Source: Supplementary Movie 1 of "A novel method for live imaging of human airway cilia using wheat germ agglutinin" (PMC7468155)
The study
The authors test whether a fluorescent lectin, wheat germ agglutinin (WGA), can be used to look at cilia on the intact inner surface of the airway, in tissue from mice and from human patients, without detaching the cells.

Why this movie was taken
Mouse trachea is thin enough to be viewed with transmitted light, so the two kinds of image can be compared. The sample is unfixed trachea from a 12-week-old female C57BL/6 mouse, cut into strips, glued luminal side up and incubated for 1 h with FITC-WGA (8 µg/mL), a green dye-tagged lectin that binds sugar chains containing sialic acid and N-acetylglucosamine. It was viewed from above with a 60× water-immersion lens and a high-speed camera. The opening frame is labelled "Transmitted Light" and the last "Green Fluorescence" (FITC-WGA, shown in grey); whether both are exactly the same field is not stated. Playback is 0.24× real speed; the camera ran at 50 or 125 frames per second (125 would fit 30 fps playback, but this is not stated). No clock is printed. Scale bar 20 µm.

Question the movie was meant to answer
What does FITC-WGA label on the living tracheal surface, and how does any movement seen in fluorescence compare with that seen in transmitted light?

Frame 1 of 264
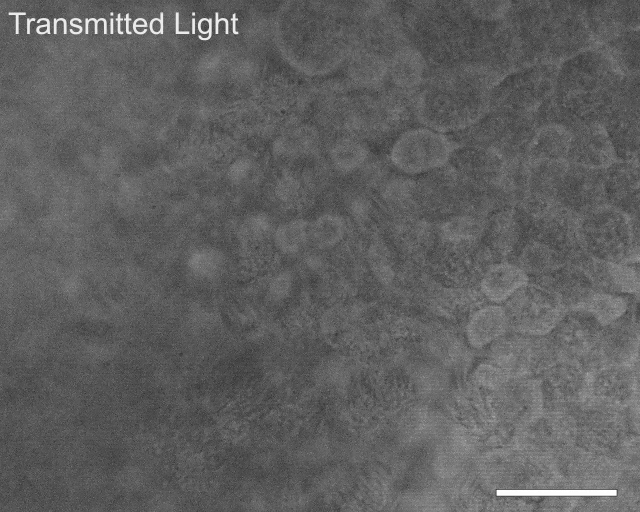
The inner surface of the mouse trachea is a mosaic of multiciliated cells and dome-topped secretory cells, mostly club cells in this species, seated on basal cells that lie out of view. From other work, each multiciliated cell carries a few hundred motile cilia about 5 µm long. Dynein motors burn ATP to slide their microtubule doublets, bending the cilia several to tens of times a second, and coordinated strokes move mucus and trapped particles toward the larynx. The ciliary membrane and the secretory cell surface both carry a glycocalyx, so FITC-WGA could mark cilia, secretory cell tops, mucus, or all three. The experiment asks which, and whether the labelled structures move as the unlabelled ones do here.

In transmitted light, where refractive index makes the contrast, the epithelium appears to retain its cellular mosaic. Smooth, sharply outlined profiles roughly 6–10 µm across are probably bulging secretory cell apices, though some could be rounded or loosened cells. Between them, patches of fine, streaky texture are probably ciliary tufts seen from above. The strip is not flat, so only part of the surface lies in focus. A single frame cannot show whether the cilia are beating; later frames must test that.

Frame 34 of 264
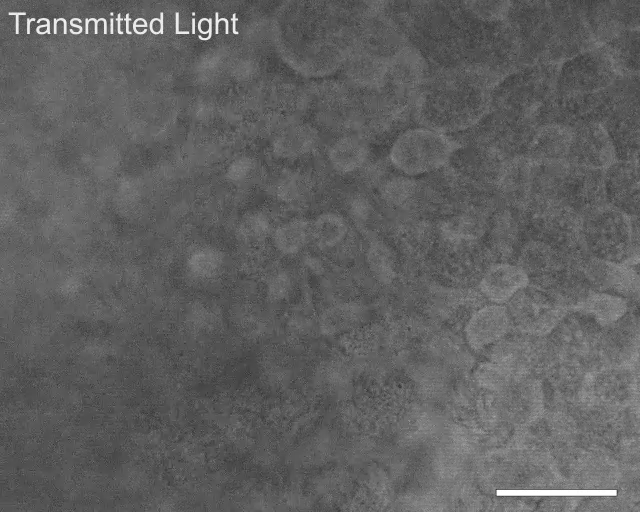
The multiciliated cells are beating: their patches change rhythmically while the surrounding cell outlines hold their places, so drift or refocusing of the whole strip is a poor explanation. Beside the oval cell top in the lower centre, the ciliary patch brightens and dims about every 12 frames, nearly three cycles in this interval. In the patches below, the streaks of the first frame have become fine speckle. Streaks probably mark cilia lying bent along the surface, and speckle cilia seen closer to end-on, as dynein-driven bending tilts the shafts through each stroke. The oval cell top shows more clearly midway through the interval and is partly lost under speckle again by its end, as expected if neighbouring cilia sweep across it.

The smooth, rounded profiles keep their shape, supporting the reading that they are non-ciliated apices, or at least fixed cells. The rhythm would be about 10 Hz at 125 frames per second, or about 4 Hz at 50. From other work, wild-type mouse trachea beats at about 9–10 Hz (PMC8008965, PMC2654158), which favours the faster camera rate. Stroke direction cannot be read, and no particle is clearly carried along, so transport remains untested.

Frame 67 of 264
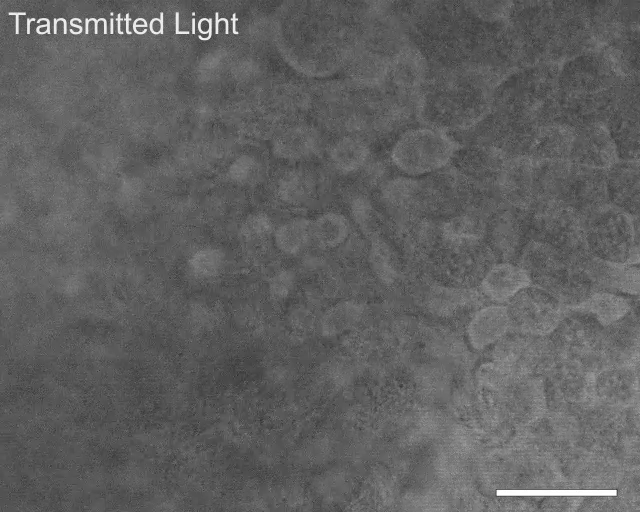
The ciliary tufts continue to change back and forth rather than drift steadily, and the rhythm persists at about 12–13 frames per cycle, so this is repeated beating and not a single rearrangement. In the lower central patches, the speckle gives way to oblique streaks, returns more clearly late in the interval, then softens again. The oval cell top, partly hidden under speckle at the start, is uncovered early and stays at least faintly visible. Dynein-driven bending probably tilts the shafts in and out of the focal plane and across neighbouring cell tops, although power-stroke direction remains unresolved.

Coarse speckle in some patches near the bright, smooth profiles persists throughout without a clear rhythm. These dots are therefore more likely granules or microvilli of non-ciliated cells than moving shafts, so speckle alone does not identify a beating tuft.

The smooth profiles keep their shapes and neighbours, and the strip slides by only about 0.3–0.4 µm late in the interval. That slow slip is far smaller than a cell and is not migration. No particle shows sustained transport.

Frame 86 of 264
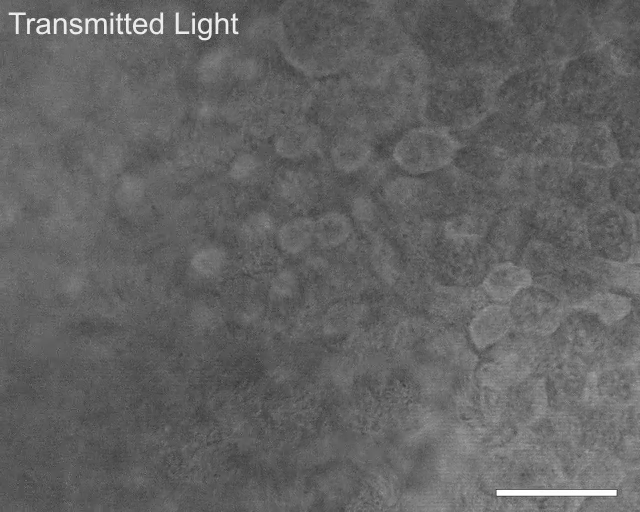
The cilia pass through further stroke cycles. The central oval cell top, partly visible at first, is lost under speckle, emerges clearly mid-interval, then fades as fine texture returns over it. Its outline keeps its place, as expected if bending shafts from neighbouring multiciliated cells sweep across a stationary apex. This cover–uncover–cover sequence takes roughly 13 frames and matches the rhythm of the patch beside it, repeated six times or so since the movie began. At 125 frames per second that is about 10 Hz, plausible for mouse airway cilia, although the camera rate is unconfirmed.

The cells do not share one rhythm. The patch beside the oval top cycles in 12–13 frames, while the tuft just above the paired round apices has cycled in about nine, so neighbouring cells can slip out of phase with one another. This argues against one fixed wave sweeping all of them, although metachronal order within a single patch is still possible. The whole image brightens and grows grainier in the last few frames, so new speckle appearing then is not good evidence of ciliary activity. The smooth apices hold their shape, and no particle is visibly transported.

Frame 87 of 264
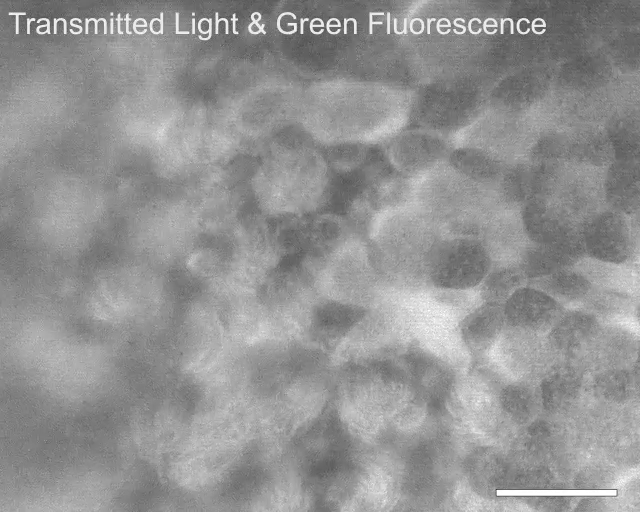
FITC-WGA now shows that the tracheal surface is chemically patchy. The lectin signal is strong over the multiciliated areas and weak over many of their neighbours. This is a switch to combined illumination, not a cellular response, and the paired round apices and the large oval apex nearby keep their positions, so the field is essentially the same.

The lower central patches whose texture kept changing now carry bright, finely streaked tufts. This supports WGA binding to the glycocalyx of the ciliary membrane, although trapped mucus could add to the smoother bright sheets. The central oval top that was repeatedly covered lies at a WGA-poor gap between labelled areas, as expected for a non-ciliated apex swept by neighbouring cilia. Several smooth profiles are also weakly labelled, and so is the coarsely speckled cell near them, which makes microvilli or granules likelier there than cilia.

One combined frame cannot show whether the labelled tufts beat.

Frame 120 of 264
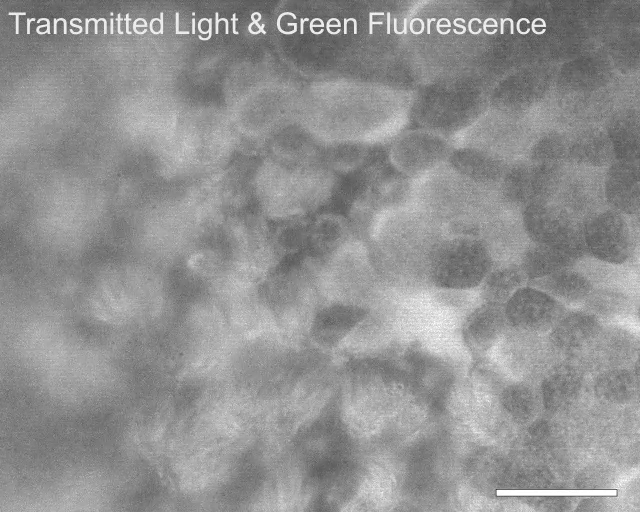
The WGA-labelled tufts are beating, so the lectin seems to bind the ciliary glycocalyx without stopping dynein-driven bending, although the transmitted light still in the image could supply some of this motion. Beside the small WGA-poor gap in the centre, bright curved strands appear, lie at a different angle a few frames later, briefly form a V and then fade into even texture, in a cycle of about 10–12 frames. These are probably bundles of cilia tilting together, though a tethered mucus thread tugged by cilia could look similar. The gap's tuft-side border shifts back and forth while the gap keeps its place, consistent with shafts sweeping over the edge of a non-ciliated apex.

The broad bright sheet on the other side of the gap is not passive. Its flank frays and straightens, its lower edge swinging by about 1 µm every 12–13 frames, the rhythm this same place showed in transmitted light. The flank therefore probably consists of beating cilia, while its brightest core changes little here and could also hold mucus or dense glycocalyx. Granular, weakly labelled apices stay still, and no material is clearly transported.

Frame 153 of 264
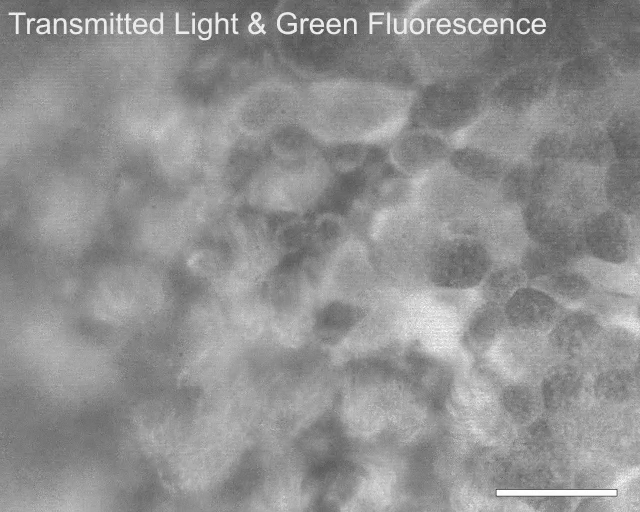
The WGA-labelled tufts keep changing reversibly, so the lectin-coated cilia are still going through repeated strokes. The best evidence is at tuft edges: beside the small central WGA-poor gap, labelled material advances over one flank, retreats and returns, while the gap stays put. Near the small round apices above it, the tuft border turns from a smooth edge into a comb of fine strands and back, as expected if bundles of shafts lean over a non-ciliated neighbour and then lift away. The dim band below the gap is veiled and cleared about three times, roughly every 10–11 frames.

A tuft farther out, on a less sharply focused part of the strip, shows a fan of strands that blurs by the end, so activity extends beyond the central patches. The flank of the broad bright sheet also keeps swinging, every 12–13 frames. Granular and small round apices stay still beside these moving edges, which favours local ciliary motion over movement of the whole strip. Transmitted light still contributes, so fluorescence alone must confirm this. Stroke direction and mucus transport remain unresolved.

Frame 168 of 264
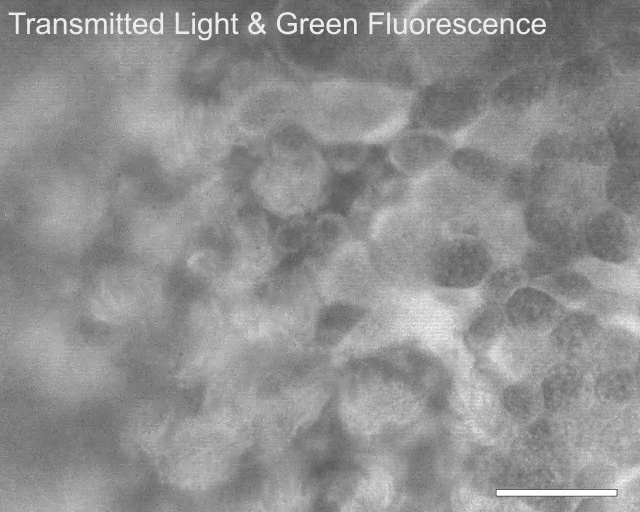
The ciliated tufts are still cycling through strokes, each at its own rate, with the lectin bound. The dim band below the central WGA-poor gap is veiled at first, darkens within about five frames, stays exposed for a similar time, then is partly veiled again. Near the paired round apices, labelled material draws back to expose a longer dark cleft mid-interval, then covers its lower end. Just above them, a labelled patch tightens into a smooth round profile, is drawn sideways and frays, then rounds up again about nine frames later. A patch here had the same nine-frame rhythm in transmitted light, so this is probably a tuft swaying and not a dome-shaped apex swept by neighbours.

The band and the flank of the bright sheet take about 10–13 frames per cycle. With the nine-frame tuft, this would mean about 10–14 Hz if the camera ran at 125 frames per second, and it matches the rates of the same places in transmitted light. This is consistent with WGA not greatly slowing the beat, but the tissue was stained throughout and there is no unlabelled control. Granular apices remain still, and no transported particle is evident.

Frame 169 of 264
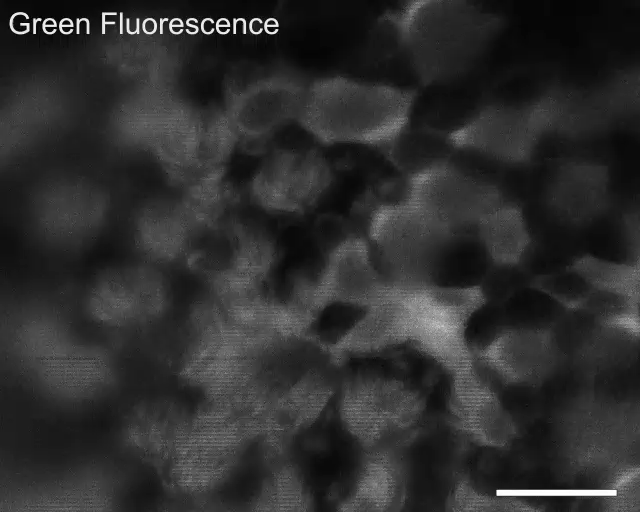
With transmitted light removed, FITC-WGA alone shows that neighbouring cells differ sharply in the sugars they expose; the shared cell outlines show this is the same field under changed illumination, not a cellular response. The granular apices turn almost black and lose their speckle, so that texture came from refractive structure, probably granules or microvilli, and not from labelled cilia. The paired round apices and the small central gap are also nearly unlabelled.

The tufts whose edges kept shifting remain labelled, and the brightest sheet lies over a patch that pulsed rhythmically in transmitted light, supporting lectin on the ciliary glycocalyx. The patch above the paired apices contains irregular strands, which favours a tuft over a smooth dome, though the regular parallel banding elsewhere is a recording effect and should not be read as cilia. A large oval apex with moderate signal and a brighter rim looks smooth, yet its place also flickered weakly in transmitted light, so it may be a ciliated cell focused below its shafts. WGA is probably not exclusive to cilia: some other evenly labelled, rimmed apices gave no clear beat. A single fluorescence frame cannot show beating.

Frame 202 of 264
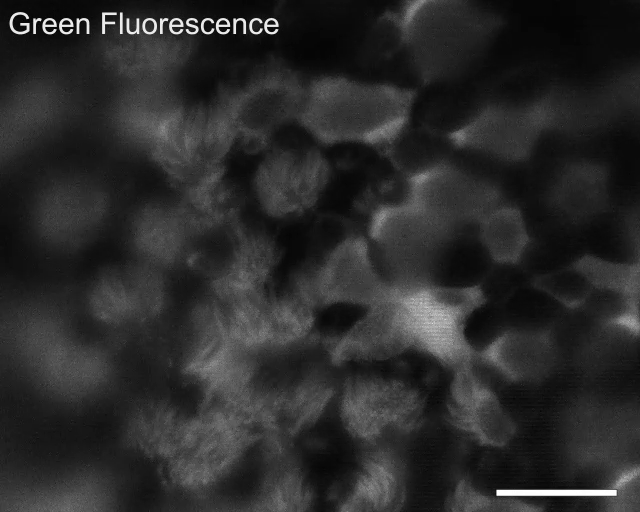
The cilia are beating with WGA bound, and this is now visible in fluorescence alone, so transmitted light can no longer account for the motion. The tuft above the paired round apices is compact at first, loosens into ragged strands drawn to one side, and gathers again every nine frames or so, ending compact after about three cycles. Strands now cross its whole width, which identifies it as a multiciliated cell. Beside the central WGA-poor gap, labelled shafts lean over the tuft-side edge and withdraw while the gap stays put.

At 125 frames per second, that tuft would beat at about 13–14 Hz, the rate found there in transmitted light. The flank of the bright sheet is slower: its lower edge swings by more than 1 µm every 12–13 frames, about 10 Hz, so it too carries beating cilia. A dark-centred cell above the tuft is faster, with a faint fringe that flickers outside its rim about every seven frames, near 18 Hz. Curved, roughly parallel strands stand out within the tufts as the recording bands fade, probably neighbouring shafts bending together.

The WGA-poor granular and round apices stay still. No labelled material is visibly transported.

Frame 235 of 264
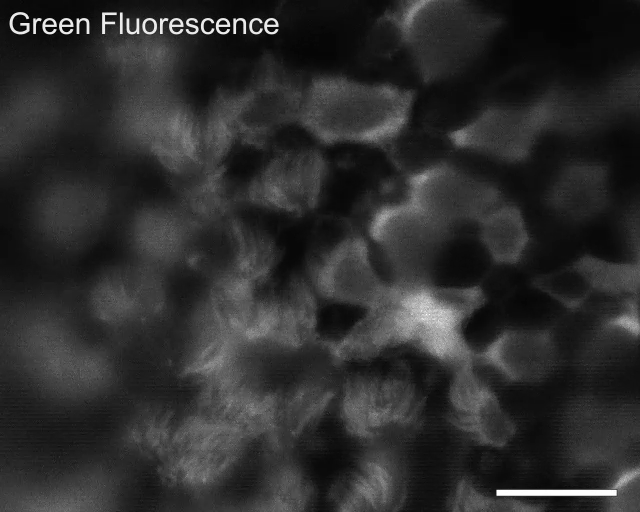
The WGA-labelled cilia keep beating, and fluorescence alone now reproduces the switch between speckle and streaks first seen in transmitted light. The rounded tuft below the central gap is mostly speckled at first and ends as curved, roughly parallel strands. The speckle is probably labelled shafts or tips seen near end-on, and the strands neighbouring shafts lying over together, so the lectin probably coats the same structures that moved in transmitted light. The tuft's two sides do not keep time: one repeats about every 12 frames, the other roughly every 18–20, so it may be two cells, or one with poorly coupled cilia.

Beside the gap, labelled cilia gather into a bright curved band, exposing a dark cleft, spread out, then gather again about 12 frames later. At 125 frames per second that is about 10 Hz, close to the transmitted-light rate.

The wedge-shaped apex above the gap holds its place, but its paler rim brightens and dims in a similar rhythm, probably as cilia swing across it. The bright sheet stays anchored at its core while its flank keeps frayed-to-straight cycles of 12–13 frames, among the strongest movements in the field, so this is active beating and not mere tugging at a margin. Nothing is visibly transported.

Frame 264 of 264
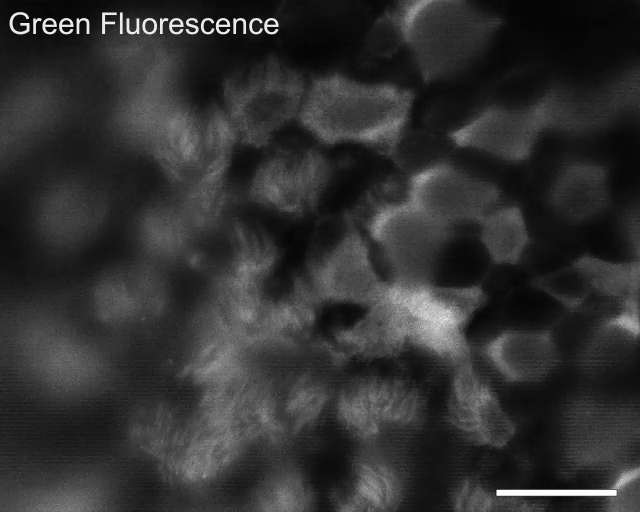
The labelled cilia keep beating to the end, including those of the bright sheet's flank. Where the sheet borders the central WGA-poor gap, its straight edge turns into a ragged fringe over the gap, straightens, and frays again about every 12–13 frames, the last time in the final frame, with faint striations between. The brightest core pulses only slightly in the same rhythm and keeps its place; it may be dense cilia, mucus or thick glycocalyx over the beating patch.

In the rounded tuft below, curved strands give way to dots, streaks and finally a comb of short strands, as expected of shafts tilting through strokes. Above the paired round apices, the dark-centred cell's fringe flickers about every seven frames, faster than its neighbours, and the large oval apex has a finely serrated rim that brightens about every 14–15. Both are probably ciliated cells cut below their shafts, although neighbours' cilia could contribute. The strands look crisper here partly because the recording brightens and sharpens.

FITC-WGA thus marks moving cilia, and some labelled apices with no clear beat, while granular apices stay dark. Each cell's fluorescence rhythm agrees with that of the same place in transmitted light. Mucus transport remains unproven.

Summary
In the tracheal epithelium, multiciliated cells sit among non-ciliated, probably mostly club, cells. Dynein bends the cilia, and coordinated strokes normally move mucus. The movie joins three views of one field: transmitted light (frames 1–86), both (87–168) and fluorescence alone (169–264), each about 0.7–0.8 s if the camera ran at 125 frames per second. At least the last two were not filmed continuously, because ciliary positions do not carry over the cut. In transmitted light, ciliary patches switched between streaks and speckle and repeatedly veiled a stationary neighbouring apex. With fluorescence added, FITC-WGA lay on these patches but weakly on granular and many rounded apices. In fluorescence alone, labelled tufts kept gathering, fraying and tilting. The dominant cycle was 11–13 frames in every view, about 10–11 Hz at 125 frames per second (about 4 Hz at 50). The strip slid by only about 0.5 µm, so local ciliary motion is the explanation. No mucus or particle was clearly transported.

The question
The movie largely answers this. FITC-WGA labels beating cilia: strands in fluorescence alone move in the same patches that moved in transmitted light. The frequencies match too. Where both views show a rhythm, the typical rate is the same within resolution, and individual cells keep their own: the tuft above the paired round apices takes about nine frames in each view, the bright sheet's flank 12–13. Fluorescence shows the motion with much better contrast. Binding does not stop beating; whether it slows it cannot be told, because the tissue was stained throughout and the camera rate is not stated. At about 10 Hz the rate would equal published wild-type mouse trachea, including tissue live-stained with fluorescent WGA (PMC8008965).

Selectivity is good but incomplete. Where the tissue is in reasonable focus, a clear transmitted-light beat was detected in about three quarters of the most strongly labelled area and about 3% of the least labelled. Granular and many rounded apices are nearly unlabelled and still. Some moderately labelled, rimmed apices gave no clear beat; these could be non-ciliated glycocalyx, or ciliated cells focused below their shafts.

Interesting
First, neighbouring cells beat at different rates, and these recur in all three views. A dark-centred cell cycles in about seven frames (near 18 Hz at 125 frames per second), the tuft beside it in nine, most patches in 11–13, and one side of the rounded tuft in 18–20. Such cells cannot stay in one fixed phase relation, unlike the near-unison reported for wild-type trachea (PMC8008965). Local cell signalling, mucus load or damage from cutting could explain it. Confidence in the difference is high, in the cause low; test with longer recordings, tracer beads, and calcium imaging or cAMP stimulation.

Second, the smooth oval apex and the brightest sheet, which look like non-ciliated surface or mucus in single frames, also pulse rhythmically. They are probably ciliated cells partly cut by the focal plane, perhaps with mucus over the sheet's core, which would make WGA more cilia-selective than it first appears. Confidence is moderate; test with focal stacks, acetylated tubulin and MUC5B staining, and gentle washing.

Third, granular apices are visible in transmitted light but almost black in fluorescence (frame 169). They are probably club cells exposing few WGA-binding sugars, or apices outside the labelled plane. Confidence is moderate; test with SCGB1A1 staining, other lectins and sialidase treatment.

